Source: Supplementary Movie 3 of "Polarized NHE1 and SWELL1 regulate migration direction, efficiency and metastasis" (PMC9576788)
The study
The authors study NHE1, a sodium/hydrogen exchanger, and SWELL1 (LRRC8A), a volume-regulated chloride channel, in human MDA-MB-231 breast cancer cells. They deplete one or both with shRNA and test cell volume, migration in narrow channels, behaviour of spheroids, and metastasis.

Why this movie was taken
It extends the channel experiments to 3D. Spheroids grown in Matrigel for about 10-15 days were embedded in 3D collagen type I gel and filmed. Left panel, SC: scramble control cells. Right panel, Dual-KD: cells with both NHE1 and SWELL1 knocked down. The images are greyscale transmitted light (10x phase objective), with no fluorescent marker. The methods give one frame every 20 min; the printed clock (h:min) runs from 00:00 to 24:00. Scale bar 50 µm. The paper does not say what the large dark round objects at the edges of the field are.

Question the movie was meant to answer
What do the spheroids and their cells do over time in the collagen gel, and does this differ between control and double-knockdown cells?

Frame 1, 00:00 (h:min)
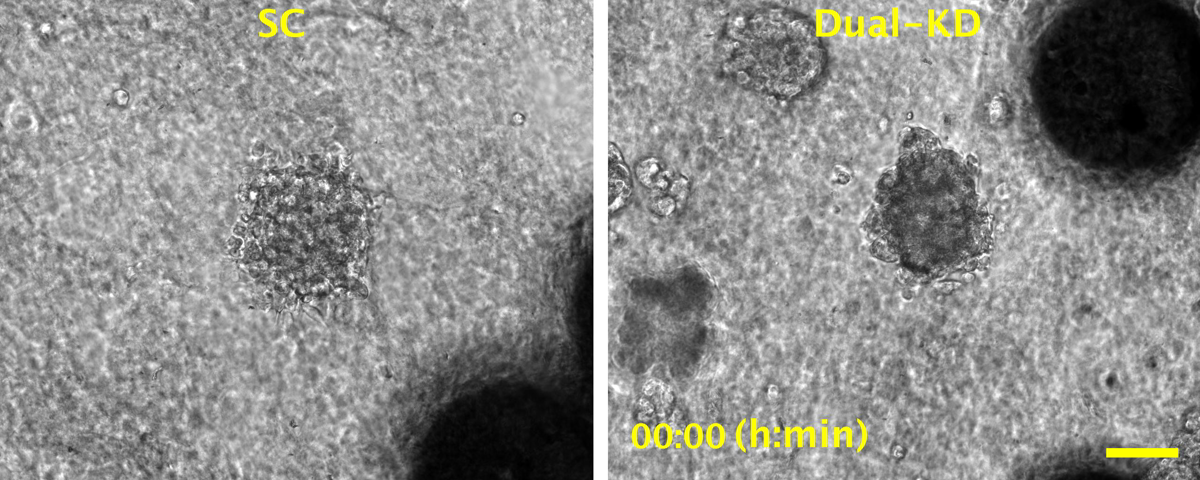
Each spheroid is a ball of roughly a hundred micrometres of MDA-MB-231 cells, a mesenchymal-like, weakly cohesive breast cancer line, now surrounded by fibrous collagen I. To leave, a rim cell must grip fibres with integrins, extend an actin-driven protrusion, loosen from its neighbours and squeeze its body and nucleus through the pores or digest a path. Ion transport may add a second drive: NHE1 exports protons and imports sodium, which draws in water and favours local swelling, while SWELL1 releases chloride, with water following, and favours shrinkage. In the osmotic engine model, swelling at the front and shrinkage at the rear help a confined cell advance; in MDA-MB-231 cells in narrow channels NHE1 does collect at the leading edge [PMC9646524]. NHE1 also sets the pH that tunes actin and adhesion. The double knockdown tests whether escape into a 3D matrix needs these transporters.

At time zero both spheroids are still largely intact. Control cells already send short, spiky protrusions into the collagen, so they have probably begun to engage it. The knockdown spheroid is of similar size, with a denser core, a small bud of cells on its upper side and mostly rounded cells at its rim, plus an elongated one along its lower edge. The darker core could reflect tighter packing, thickness or dead cells. Other clusters lie nearby in the knockdown gel, so stray cells there need not come from the central spheroid.

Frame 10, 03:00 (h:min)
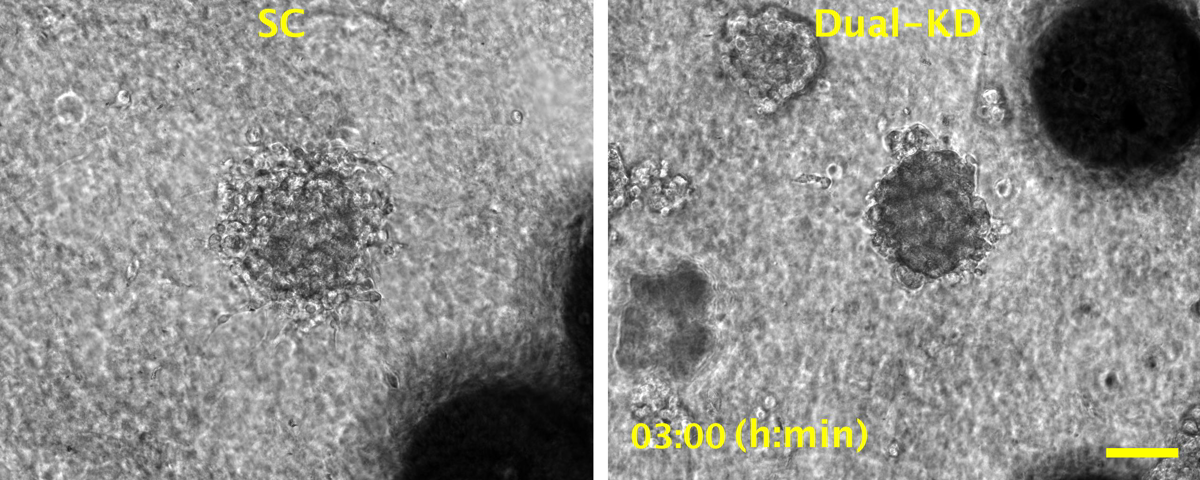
The control spheroid is loosening from the outside in. Over three hours its rim cells resolve into separate bodies around a denser core, and the margin advances roughly 10 µm on most sides. So far this is mostly a spreading collar, but a first leader is already leaving: from about 02:40 a spindle cell slides out at the lower left, with a long process ahead and a tail still reaching back to the rim. Gripping fibres and pulling with actomyosin, together with weak cell-cell adhesion, would produce this. Proliferation is unlikely to act so fast, though flattening or relaxation of the spheroid could contribute.

The knockdown spheroid keeps a compact core of about 75 by 90 µm, which becomes rounder and more sharply bounded. The bud on its upper edge stays attached and broadens slightly. Rim cells therefore move or loosen but gain little ground. In the gel to the left, a small group of knockdown cells is more active: one sends a fine process away from the spheroid and its body creeps about 20-25 µm after it, so loss of both transporters abolishes neither polarisation nor slow travel. Whether transport-driven volume change explains the difference between the spheroids cannot be read from these images.

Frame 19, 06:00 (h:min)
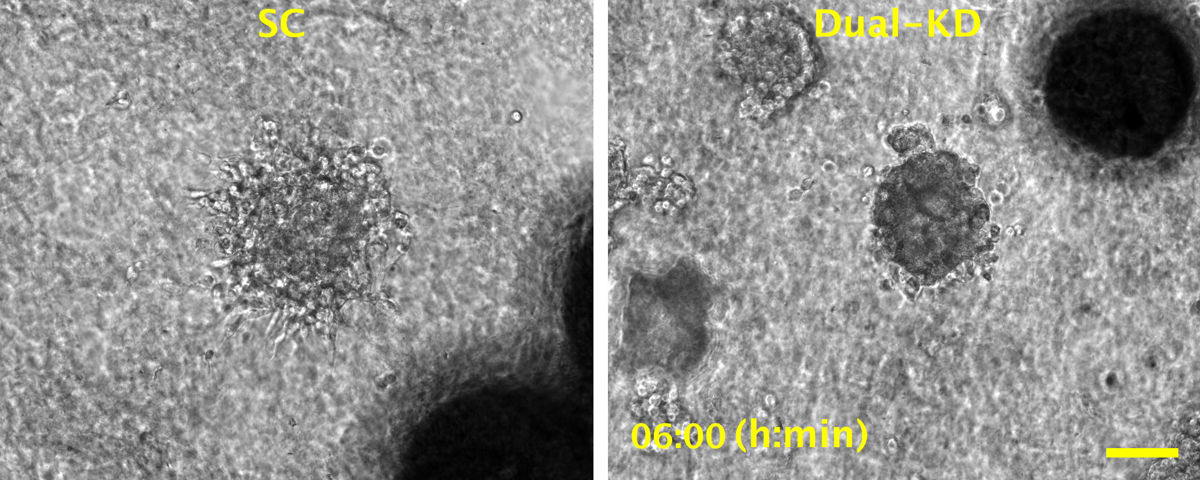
The control spheroid is shifting from a loosened collar to radial invasion. Its rim cells elongate and point outward, most clearly along the left and lower edges, and the margin gains about another 10-15 µm per side. Single-cell escape has also begun: the spindle cell at the lower left drops its tail by 03:20 and stands free, moves about 25 µm between 02:40 and 04:00, then slows and changes shape in place for two hours. A leader can thus let go of its neighbours, sprint and stall. The dense core fades into a looser, grainier mass, which suggests that the spheroid is thinning as cells move outward and lose contact, rather than growing. The radial alignment fits cells pulling on collagen fibres and following them, though the fibres cannot be resolved here. Most cells still remain near the parent mass.

The knockdown core barely changes in size and stays sharply bounded, and its upper bud stays compact. Escape is not fully blocked: at the right rim, a cell stretches outward between about 03:40 and 05:00, and a small cell or pair then lies just beyond the edge. Knockdown cells can therefore protrude and probably detach, but few convert this into sustained advance. That could reflect weaker propulsion, altered adhesion or stronger cohesion, which these images cannot separate.

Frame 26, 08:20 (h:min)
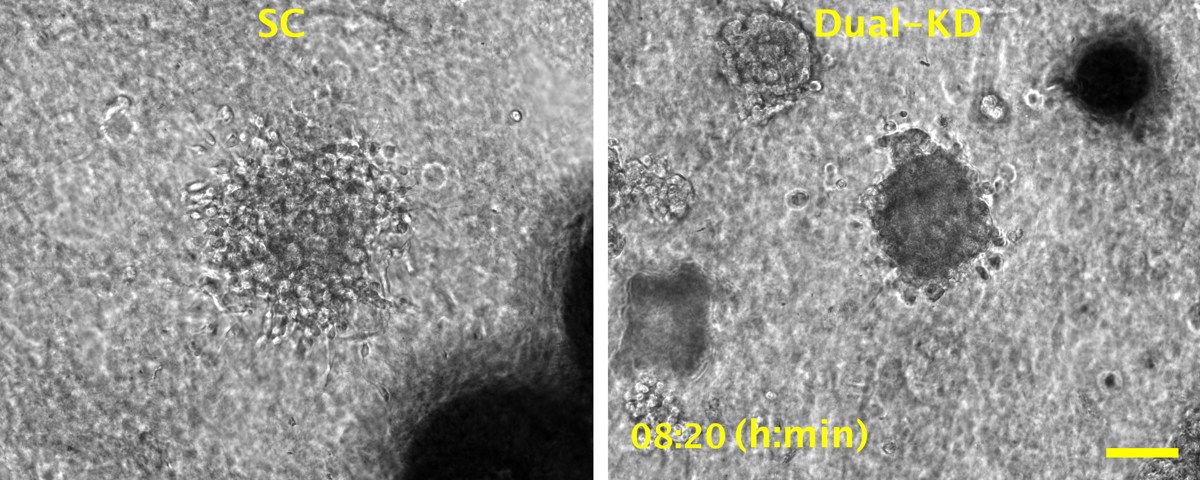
The control spheroid keeps dispersing but gains less ground than before, perhaps 5-10 µm at most edges. Its cells increasingly resolve as separate bodies, so weakening contacts and spacing out within the mass now stand out more than frontal advance. At the lower edge, a slender process reaches well beyond the margin, probably a leading cell probing for grip on collagen, and a few spindles lie clear of the lower-left rim. A solitary control cell to the upper left stretches into a spindle by 07:40 and bends into an arc by 08:20, next to a large defocused rounded outline at another depth; bending suggests that it is changing direction or losing grip at one end.

The knockdown core stays compact and becomes more angular, while its upper bud opens into an irregular fringe. Rounded cells at its right rim shift and change shape but remain close by, so motility persists without sustained escape. The large dark sphere nearby shrinks from about 105 to 60 µm across, probably a dissolving gas bubble, not a contracting spheroid, though its identity is unconfirmed.

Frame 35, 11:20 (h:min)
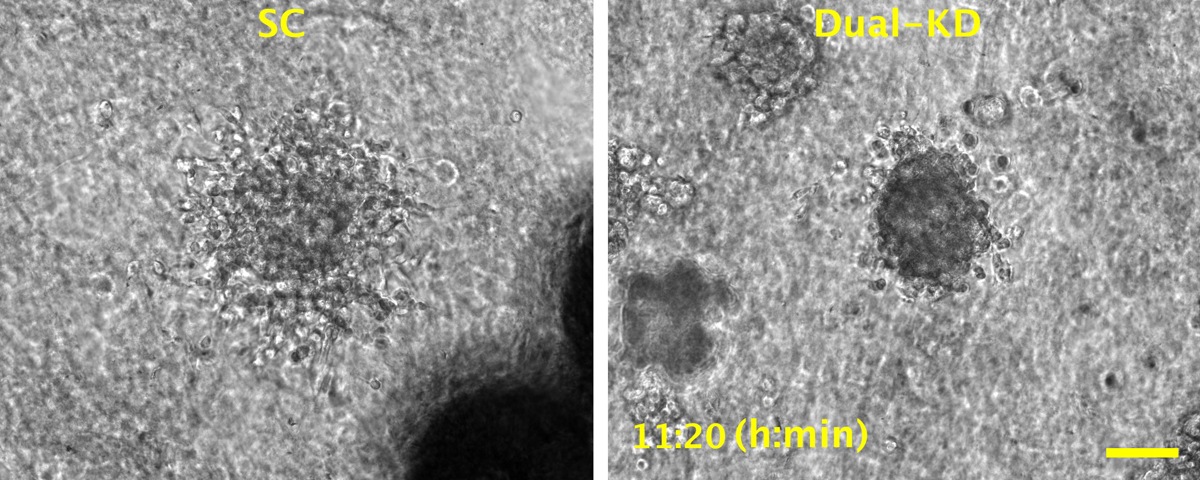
The control spheroid keeps feeding cells into the collagen, now unevenly. Its lower margin gains perhaps 5-10 µm, while the other sides gain about 5-10 µm or less. Below the spheroid, the process seen earlier proves to belong to a leader: around 10:00-10:40 its cell body hangs at the end of a tail at least 35 µm long that still reaches back to the rim, while its front extends farther into the gel. From about 10:00 a thinner zone also separates the core from the lower collar, as if the lower cells are moving off as a group. More cells lie clear of the lower-left rim, so single-cell escape now adds to the advancing front, although cells entering focus from another depth cannot be excluded.

The knockdown spheroid sheds or loosens cells without dispersing. Its core becomes a slightly narrower oval, and its upper fringe resolves into separate rounded cells, several just off the upper-right rim by 11:20. A cell at the lower right elongates, rounds up, then lengthens again with little net displacement. Shape change is therefore not the missing step; probably traction, propulsion or persistence is. Some rounded cells could instead be dying or dividing.

The dark sphere vanishes between 08:40 and 09:00, strengthening the bubble interpretation.

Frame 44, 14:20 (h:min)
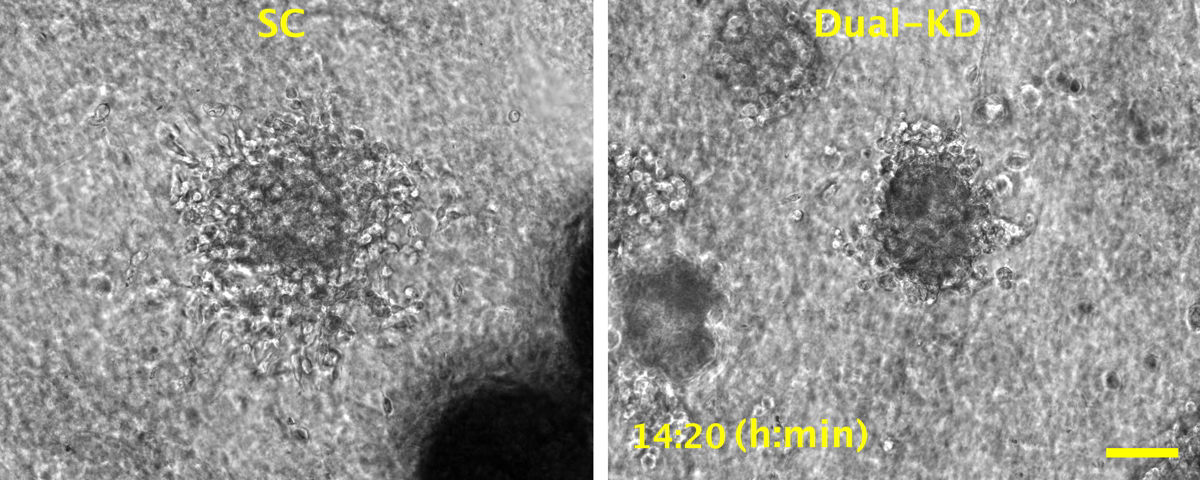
The control spheroid is moving further into single-cell escape. Its overall margin hardly advances, but more cells lie free in the gel to the right and below, and the thinner zone between the core and the lower collar persists. The leader below the spheroid loses its tail and travels roughly 35-40 µm outward between 11:20 and 13:20, close to 20 µm per hour, then hardly moves for the next hour. A small rounded body at the lower right gives way to an elongated cell slightly farther out. Leaders probably gain traction along collagen in bursts while followers stay behind. The core looks sharper again, so its earlier fading may partly reflect focus.

The knockdown core keeps its size, while loose cells accumulate around it, chiefly in the upper cap and along the left and right sides, and overlie part of its edge. This suggests delayed loosening: cells leave the compact mass but collect at its rim. Off the upper-right rim, one cell stretches into a spindle around 12:00-13:20, then becomes a short ellipse about 10 µm from where it began. Weak adhesion and elongation alone are therefore insufficient for dispersal.

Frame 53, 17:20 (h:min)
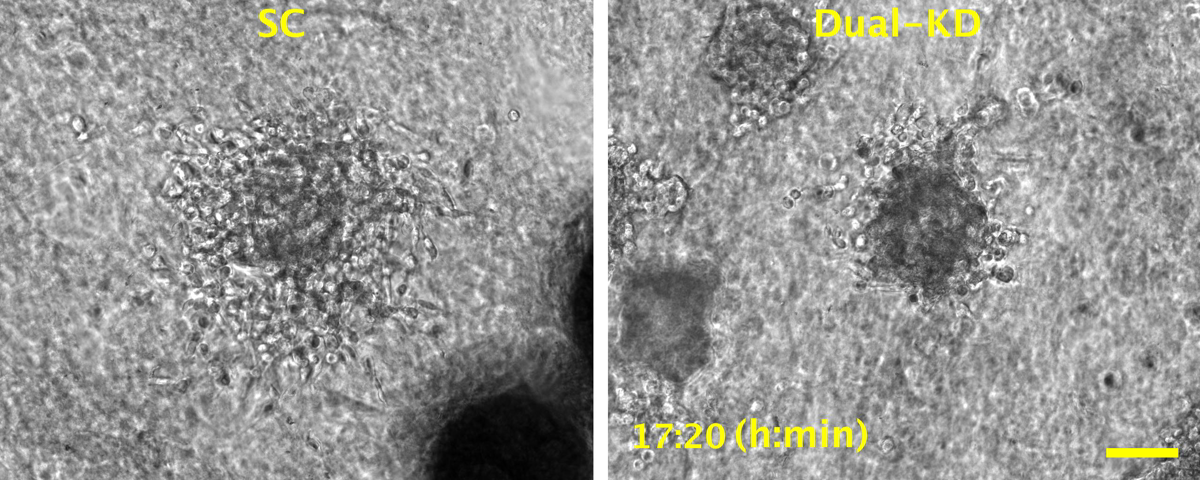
The control spheroid sends out new leaders rather than advancing as a whole. Spindle cells point into the collagen along the right and lower margins and reach up to about 15 µm beyond the previous edge, while the average rim gains only about 5 µm, and the core loses its clear boundary as cells space out. Advance is intermittent: cells at the lower-right rim stretch outward around 16:00-16:20, yet still lie close to the collar at 17:20. Leaders probably alternate between gripping, pulling and retracting. A free cell on that side lengthens at 14:40, then fades from view, so some cells may be moving through depth.

The knockdown core again keeps its size, and its rim still holds mostly rounded cells. From about 15:40, however, cells bunch at its upper right, and by 17:20 a strand reaches toward cells already in the gel. It may be a delayed, local attempt at invasion, with contact between neighbouring cells an alternative. The cell that lay just off the upper-right rim rounds up around 15:40, then stretches until, slightly out of focus at 17:20, it looks like a pair of fine streaks; its centre does not move. Elongation without displacement is thus a repeated knockdown behaviour. Escape remains reduced, not abolished.

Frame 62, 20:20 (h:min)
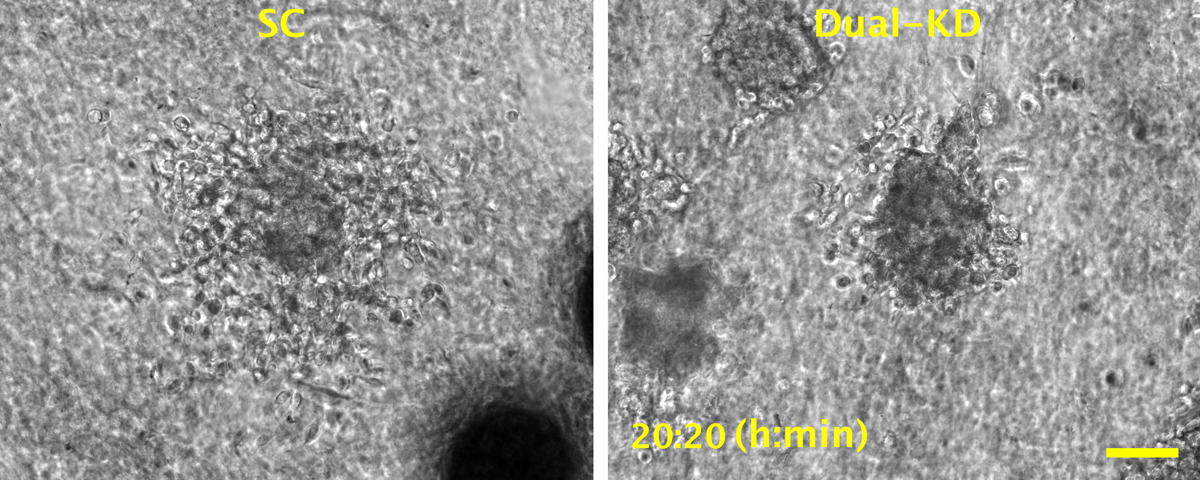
The control spheroid pushes outward again, mainly on its left and lower sides, where the margin gains about 15 µm; elsewhere it gains about 5 µm or less. On the left, spindles grow out of the rim, and at 19:00-19:40 one extends far into the collagen with its rear still anchored. By 20:00 it is a shorter cell lying free, so a leader has released its tail and detached. Many of the right-hand spindles of 17:20 are now shorter or rounded, so advance on one side goes with retraction or reorientation on another; mitosis or depth changes could contribute. At the lower-right rim a small group changes shape repeatedly and stays near the collar, while a long spindle lies beyond the lower edge. The dense centre shrinks slightly, consistent with cells moving out of it, and looks softer partly through focus.

The knockdown spheroid loosens further around a persistent core. Its left and upper-left fringe spreads about 10 µm, with several elongated cells appearing from about 18:20. On the right, cells pack into a rounded lobe about 30 by 40 µm that bulges from the rim by 19:00 but sends no stream into the gel. The upper-right strand thickens and persists, favouring a stable cell bridge over a brief protrusion. These cells can polarise and separate, yet still disperse poorly.

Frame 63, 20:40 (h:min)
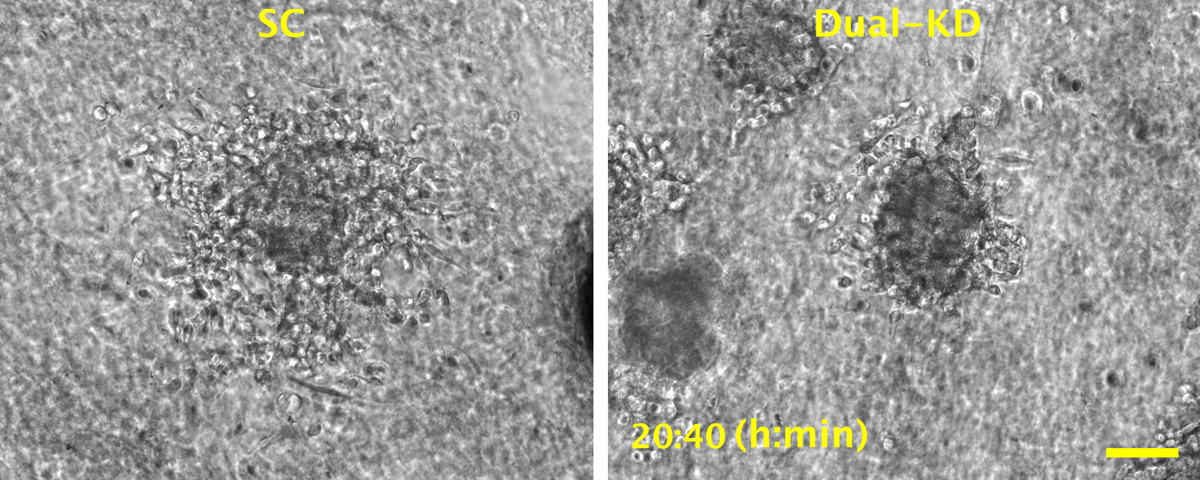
The control cells keep probing the collagen, but this interval gives little evidence of a real surge. At the right rim, several slender spindles about 30-40 µm long now point outward. One lies where a shorter process was already visible at 20:20, so a leader may have extended along collagen, yet the spindles appear just as detail sharpens across the control field, and a shift in focal plane could reveal cells already there. The lower-right group is more convincing: two touching cells reshape and separate slightly while staying by the collar, suggesting active contact remodelling without escape. The control core sharpens without changing size, its densest part still about 50 µm across, so no cells are seen to leave or rejoin it in these 20 minutes.

The knockdown core and its rounded fringe keep their extent. The fine streaks above the upper-right strand fade while its base remains, so retraction cannot be told from defocus. The cell just off the upper-right rim is stretched again in its old place, and a rounded cell at the lower-right rim now protrudes from the edge with its contact to the mass narrowed.

The large dark object below the control spheroid vanishes within one frame, again fitting a bubble rather than tissue.

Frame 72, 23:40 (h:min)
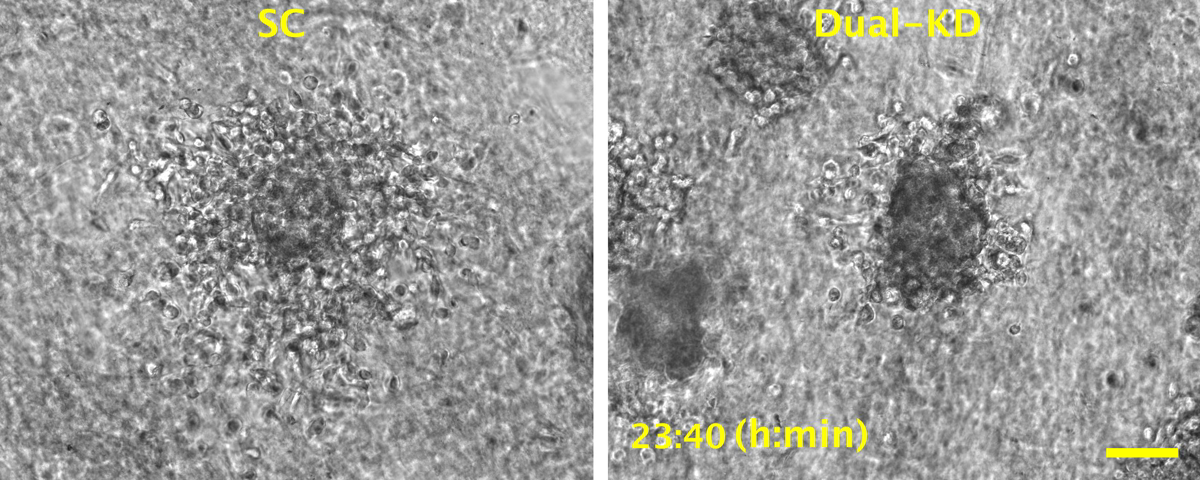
The control spheroid keeps handing cells from its centre to the surrounding gel. Its margin gains roughly 5 µm, a little more above, cells space out through the lower collar, and the densest part of the core becomes slightly smaller and grades into its surroundings. Many cells at the front are now short or rounded. The right-hand spindles come and go, clear again at 23:00 and indistinct at 23:40, and the long one below persists to about 22:20, then fades, so leaders are retracting, turning or leaving the focal plane. A pulling, spreading population with weak cell contacts would behave this way; division could add rounded cells.

The knockdown core keeps its size and sharp outline, but one cell really does escape: it separates from the lower-right rim around 21:00 and travels about 30 µm outward by 23:40, near 10 µm per hour. It is rounded most of the way and briefly elongated at 23:20. Loss of both transporters therefore does not prevent single-cell travel in this gel; what is missing is the number of cells that do it. A few left-side cells point outward, rounded cells gather below, and the upper-right strand ends in a rounded cap, without a following stream. Rounded cells also appear beside a neighbouring dark mass, probably another spheroid out of focus.

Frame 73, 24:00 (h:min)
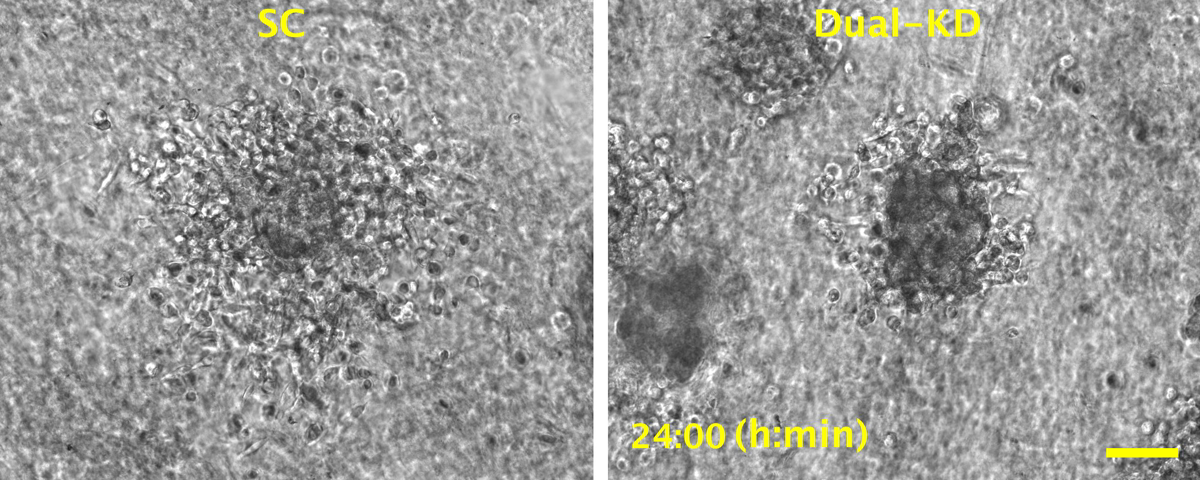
The control spheroid ends the day as a dispersed population about 250 µm across, whereas the knockdown spheroid keeps a compact core of roughly 75 by 90 µm inside a loose fringe. Little real movement can be read from these last 20 minutes. Rounded control cells sharpen above the upper rim and far to the right, while the escaped knockdown cell below the lower-right rim holds its position but fades, so a focal shift probably explains much of the change. The control's lower-right group still sits at the collar, so separation does not guarantee travel even there.

The elongated cell beside the knockdown's upper-right rim is still in the place it has held for about ten hours, and similar streaks on the left are probably stretched cells too, though aligned collagen cannot be excluded. Knockdown cells can thus loosen and polarise, and one travelled, but dispersal is strongly reduced. Loss of transporter-driven propulsion fits this, but altered pH, adhesion or traction could contribute. Proliferation is a weaker candidate for the NHE1 part, since NHE1-knockout MDA-MB-231 cells divide at a near-normal rate yet invade less [PMC4359231]. One spheroid per condition cannot separate the roles of NHE1 and SWELL1.

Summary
To leave a spheroid, MDA-MB-231 cells must loosen from neighbours, grip collagen, protrude and drive their bodies through the matrix. NHE1-driven swelling at the front and SWELL1-driven shrinkage at the rear could add propulsion. Control cells began with short protrusions on a ball about 105 µm wide. They loosened into a collar by 03:00, released a first free cell by 03:20, pointed outward by 06:00, and separated as individual bodies by 08:20. The margin advanced fastest in the first six hours (about 3-4 µm per hour), almost paused between 11:20 and 14:20 while single cells left, then moved on slowly, with a push on the left and lower sides by 20:20. Single leaders travelled in bursts near 20 µm per hour and then stalled. The final population was about 250 µm across. Double-knockdown cells also loosened and sometimes elongated, but mostly gathered around a core that kept its size throughout. A loose fringe was clear by 14:20, a strand extended at the upper right by 17:20, and a rounded lobe bulged on the right by 19:00. One cell did escape after about 21:00 and moved about 30 µm in three hours. By 24:00 core and fringe together spanned only about 150 µm. Focal shifts explain some apparent changes in the core and in free cells.

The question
Control cells disperse from the spheroid into collagen, whereas double-knockdown cells loosen but mostly stay beside a compact core. The movie answers the descriptive question clearly for these two spheroids: 00:00 shows comparable starting sizes, 08:20 and 14:20 show the divergence, and by 24:00 the average distance from centre to rim has about doubled in the control (roughly 50 to 100 µm) but grown about 1.4-fold in the knockdown (roughly 48 to 70 µm), fringe included. The defect is one of number and persistence, not an absolute block. It answers the broader comparison only partly. There is one main spheroid per condition, the knockdown core was already darker at the start, and local gels differ. The movie cannot show whether volume regulation, pH, adhesion or proliferation causes the defect, nor separate NHE1 from SWELL1.

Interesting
1. Knockdown cells separate and elongate without travelling: rounded cells crowd the rim, and one cell off the upper-right rim rounds and stretches repeatedly for over ten hours within about 10 µm of its place. Yet another, mostly rounded, covers about 10 µm per hour once free. Loosening, polarising and propulsion may be separable steps. I am fairly sure of the pattern, not the cause; some cells could be dying or dividing. Nuclear and death markers, 3D tracking and traction microscopy would test this.

2. Neighbouring knockdown clusters behave unequally. At the left edge, a few rounded groups and a larger spheroid cut by the field edge merge into a broad, loose group by 20:40, while the central core persists. Incomplete knockdown, cluster size or proliferation could explain it. Confidence is moderate, since focus and field edge limit the view. Staining individual spheroids for NHE1 and SWELL1, with size matching and rescue, would help.

3. Control dispersal is uneven, with a lower lobe separated from the core by a thinner zone from about 10:00. Local collagen alignment, perhaps strained by the nearby dark object, could guide cells. The asymmetry is fairly clear; the cause is speculative. Reflectance imaging of collagen in bubble-free and deliberately aligned gels would test it.

